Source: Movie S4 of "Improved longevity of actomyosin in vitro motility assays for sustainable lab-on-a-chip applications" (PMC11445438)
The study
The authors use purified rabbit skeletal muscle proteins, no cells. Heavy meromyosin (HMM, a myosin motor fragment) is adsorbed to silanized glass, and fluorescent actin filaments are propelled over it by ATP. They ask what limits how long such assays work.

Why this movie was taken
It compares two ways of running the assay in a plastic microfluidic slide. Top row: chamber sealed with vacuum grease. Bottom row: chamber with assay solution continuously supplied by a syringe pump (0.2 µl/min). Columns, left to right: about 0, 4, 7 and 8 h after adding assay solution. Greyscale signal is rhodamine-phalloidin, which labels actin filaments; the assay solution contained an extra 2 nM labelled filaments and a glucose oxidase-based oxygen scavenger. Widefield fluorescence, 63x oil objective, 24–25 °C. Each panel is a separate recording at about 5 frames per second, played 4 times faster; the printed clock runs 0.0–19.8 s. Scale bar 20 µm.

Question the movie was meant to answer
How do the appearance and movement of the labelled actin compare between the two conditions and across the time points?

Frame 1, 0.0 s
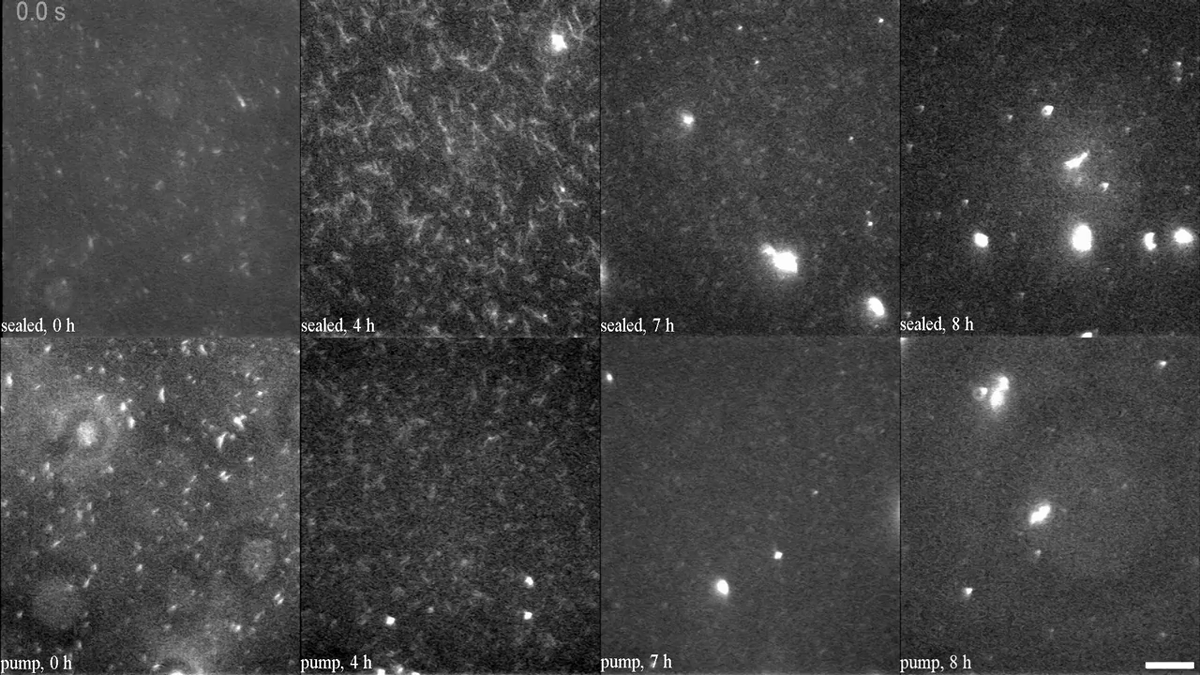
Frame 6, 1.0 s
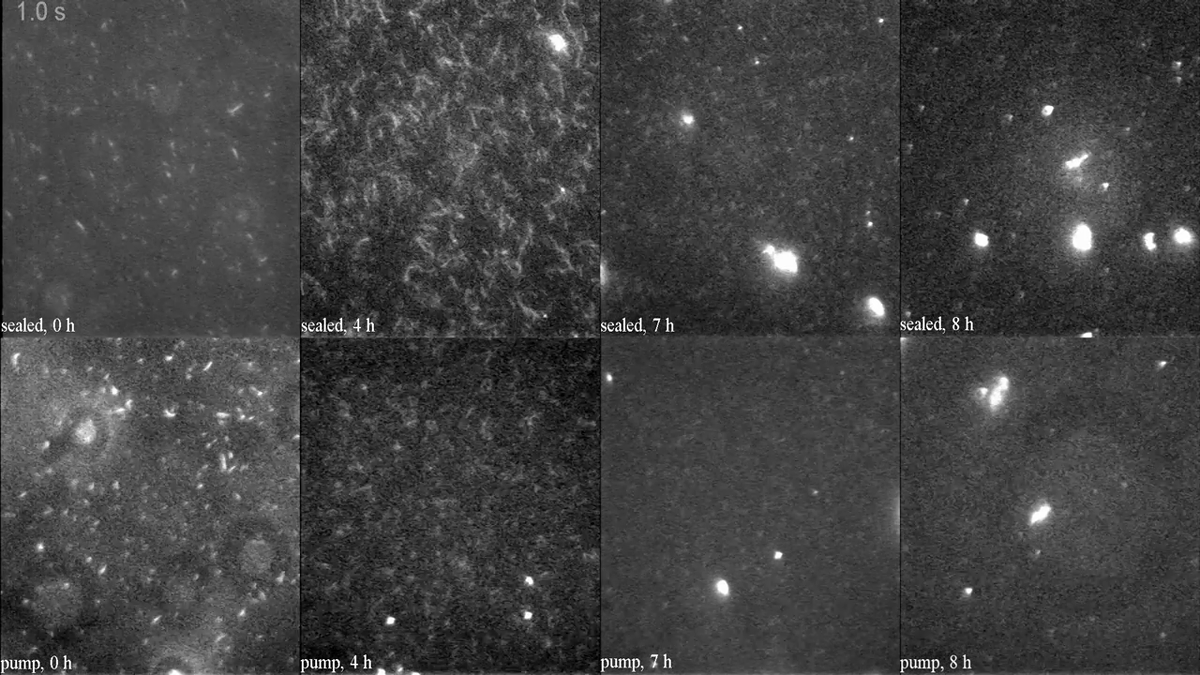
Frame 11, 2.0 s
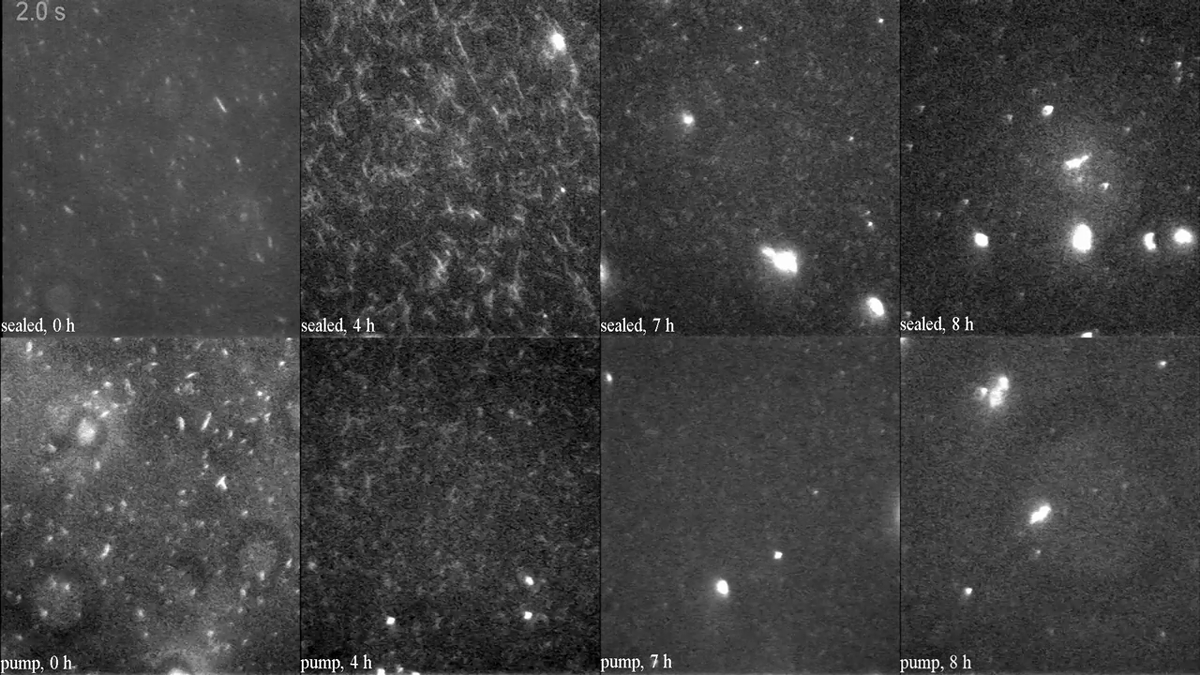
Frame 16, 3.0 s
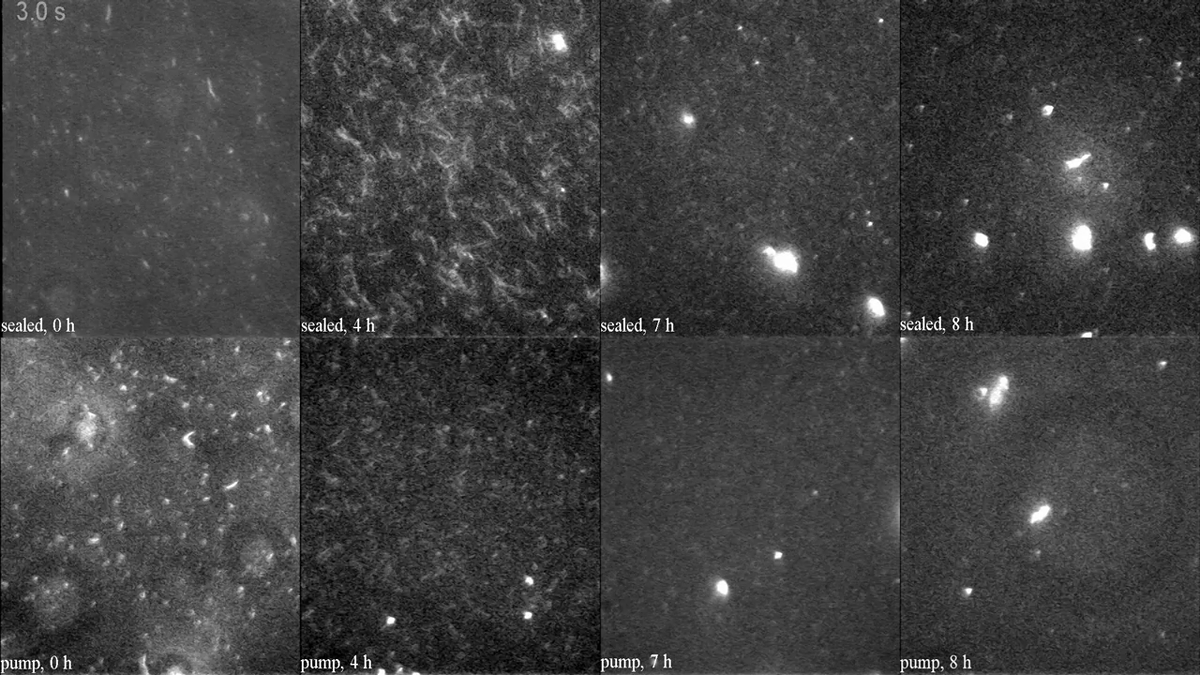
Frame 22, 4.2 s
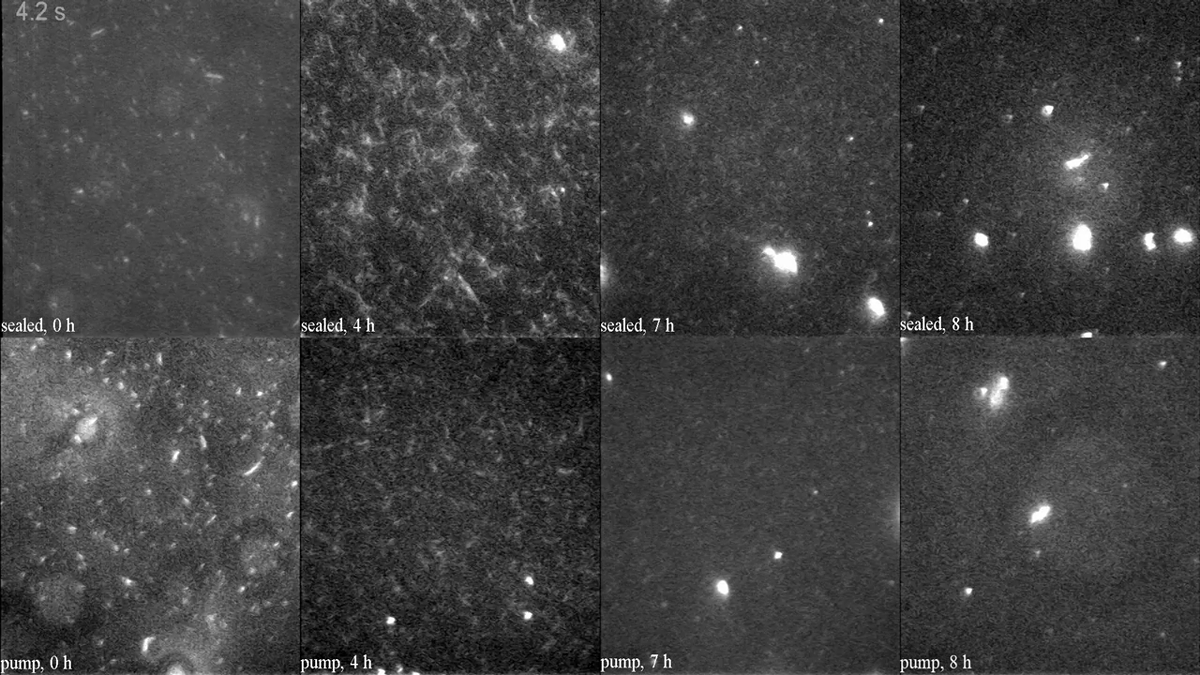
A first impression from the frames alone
Late fields lose filaments instead of showing filaments frozen on the glass, unlike simple ATP exhaustion. Seen: at 8 h only compact clumps can be resolved in both chambers, with no stationary filaments between them. At 7 h faint specks still glide at about 4 µm/s. Established: without ATP, myosin heads hold actin tightly in rigor, so plain ATP depletion should leave immobile filaments bound across the surface. Inference: the end stage is more likely loss of filaments from the surface or into clumps, or loss of heads able to hold actin, than motors simply running out of fuel. That the pumped chamber ends the same way fits. Display scaling set by bright clumps could hide faint stuck filaments, and bleaching or loss of phalloidin could do the same.

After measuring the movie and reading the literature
Moving actin gone at 8 h; chambers differ
When this motor-protein assay dies between 7 and 8 hours, the pumped chamber (one field) loses its visible actin filaments without leaving stuck ones, but the sealed chamber (one field) holds many faint stuck specks that the movie display hides, so loss and freezing cannot be told apart there.

The tests that would settle the cause cannot be run here: there are no raw images, replicate fields, binding or ATP-rescue tests, and no ATP or pH values for these chambers. Each statement below rests on one field per chamber and time.

Myosin fragments on glass push fluorescent actin filaments. The first reader noted that at 8 h only clumps remain, and argued that motors out of ATP should hold filaments in place, so the filaments must have been lost.

The stop is real in 2 of 2 fields: the moving signal is present at 7 h and absent at 8 h.

The absence of stuck objects holds in 1 of 2 fields. Averaging 100 frames uncovers dim fixed specks in the sealed chamber that the display hides: 162 above one noise unit against 54 at 7 h, in all four quadrants. The pumped chamber shows no rise (39 against 56).

I then asked what frozen filaments would look like. Freezing the 7 h moving layer into the pumped 8 h field gives 94 specks, against 53 for a noise-only control and 39 actually seen; half brightness is still detected (62 against 41), quarter brightness hardly (45 against 39). So in the pumped field filaments were lost, or dimmed more than about two- to four-fold.

The sealed chamber goes against the reader. Its gain of 108 specks exceeds the 57 that freezing the detectable 7 h filaments would add. The specks are dimmer: at two noise units the gain is 13, not the expected 50. Fixed texture regains 7-16% of the lost moving variance, which fits either a minority stuck, or all stuck at a quarter to two-fifths of their contrast. The blur suggests defocus, and that the specks are actin is inferred. Rigor is not refuted there.

For fuel, the solution regenerates ATP and the pump renews it, which makes simple exhaustion unlikely in the pumped chamber. Which of detachment, breakage, bleaching or aggregation acts is untested. A different manual-exchange flow cell still glides at 8 h.

The authors already report shortening in the sealed chamber, fewer single filaments and large aggregates in this movie, and suggest desorption, phototoxicity and bleaching. Fig. 6 plots zero for both chambers; the Fig. S10 image could not be opened. PMC7948409 explains a similar loss, with gelsolin, by fragments detaching or growing too faint. What remains is a single-field difference between chambers under the same plotted zero. I score it low.

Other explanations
1. Filaments still bound but dimmer (bleaching, phalloidin loss, free-dye background, defocus). For: S8 specks are numerous and dim; panel means fall within a recording; the paper mentions bleaching and dye build-up. Against: in P8 dimming must exceed about two-fold to about four-fold within an hour to escape the test. About 35% pumped, 45% sealed.
2. Simple ATP exhaustion with rigor. For: the sealed chamber gains immobile specks in every quadrant. Against: no gain in the pumped chamber; 1 mM ATP with a creatine phosphate/kinase system. About 20% sealed, 7% pumped as sole cause. Not refuted in the sealed chamber.
3. HMM desorbed or unable to hold actin. For: the paper proposes desorption; fits P8. Against: no floating filaments detected at 8 h (lag-1 about 0), unlike the detachment in the paper's Fig. 4A. About 30% as a contributor.
4. Acid from glucose oxidase. For: the paper ties falling pH to lost motility in open conventional cells. pH of this chamber is untested; could lie upstream of the others.
5. Field choice. Each state is one field; about 15% that it creates the sealed-pumped difference.

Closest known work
Nearest: PMC11445438 (source; opened) reports the loss of single filaments and the aggregates in this movie and most of the causes; it does not separate loss from freezing.
PMC7948409 (opened, passages): loss of observable rhodamine-phalloidin filaments in an HMM assay, explained by short fragments detaching or being too faint; differs in using gelsolin and minutes.
PMC6494787 (opened, passages): ATP-insensitive heads as obstacles to sliding; no late loss in those passages.
PMC3413815 (opened, passages): device review, nothing on this end state in the passages.
PMC4995457 (opening of abstract only): filament breakage depends on HMM density and ATP.
Left as new: only the sealed-versus-pumped difference in dim fixed specks, one field each.

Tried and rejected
My earlier claim that most filament signal is lost rather than frozen in both chambers was withdrawn for the sealed chamber after the count comparison and the noise-null freeze test. The first freeze test lacked a noise null. Band-pass spot counting gave as many sign-flipped as real peaks at low threshold and was replaced. A check gave no output. Counting moving objects at 3 sigma was dropped: motionless panels still gave 39-46 noise peaks. Absolute brightness comparison was rejected because display gain is unknown. A sensor pattern as the source of the S8 specks was rejected.

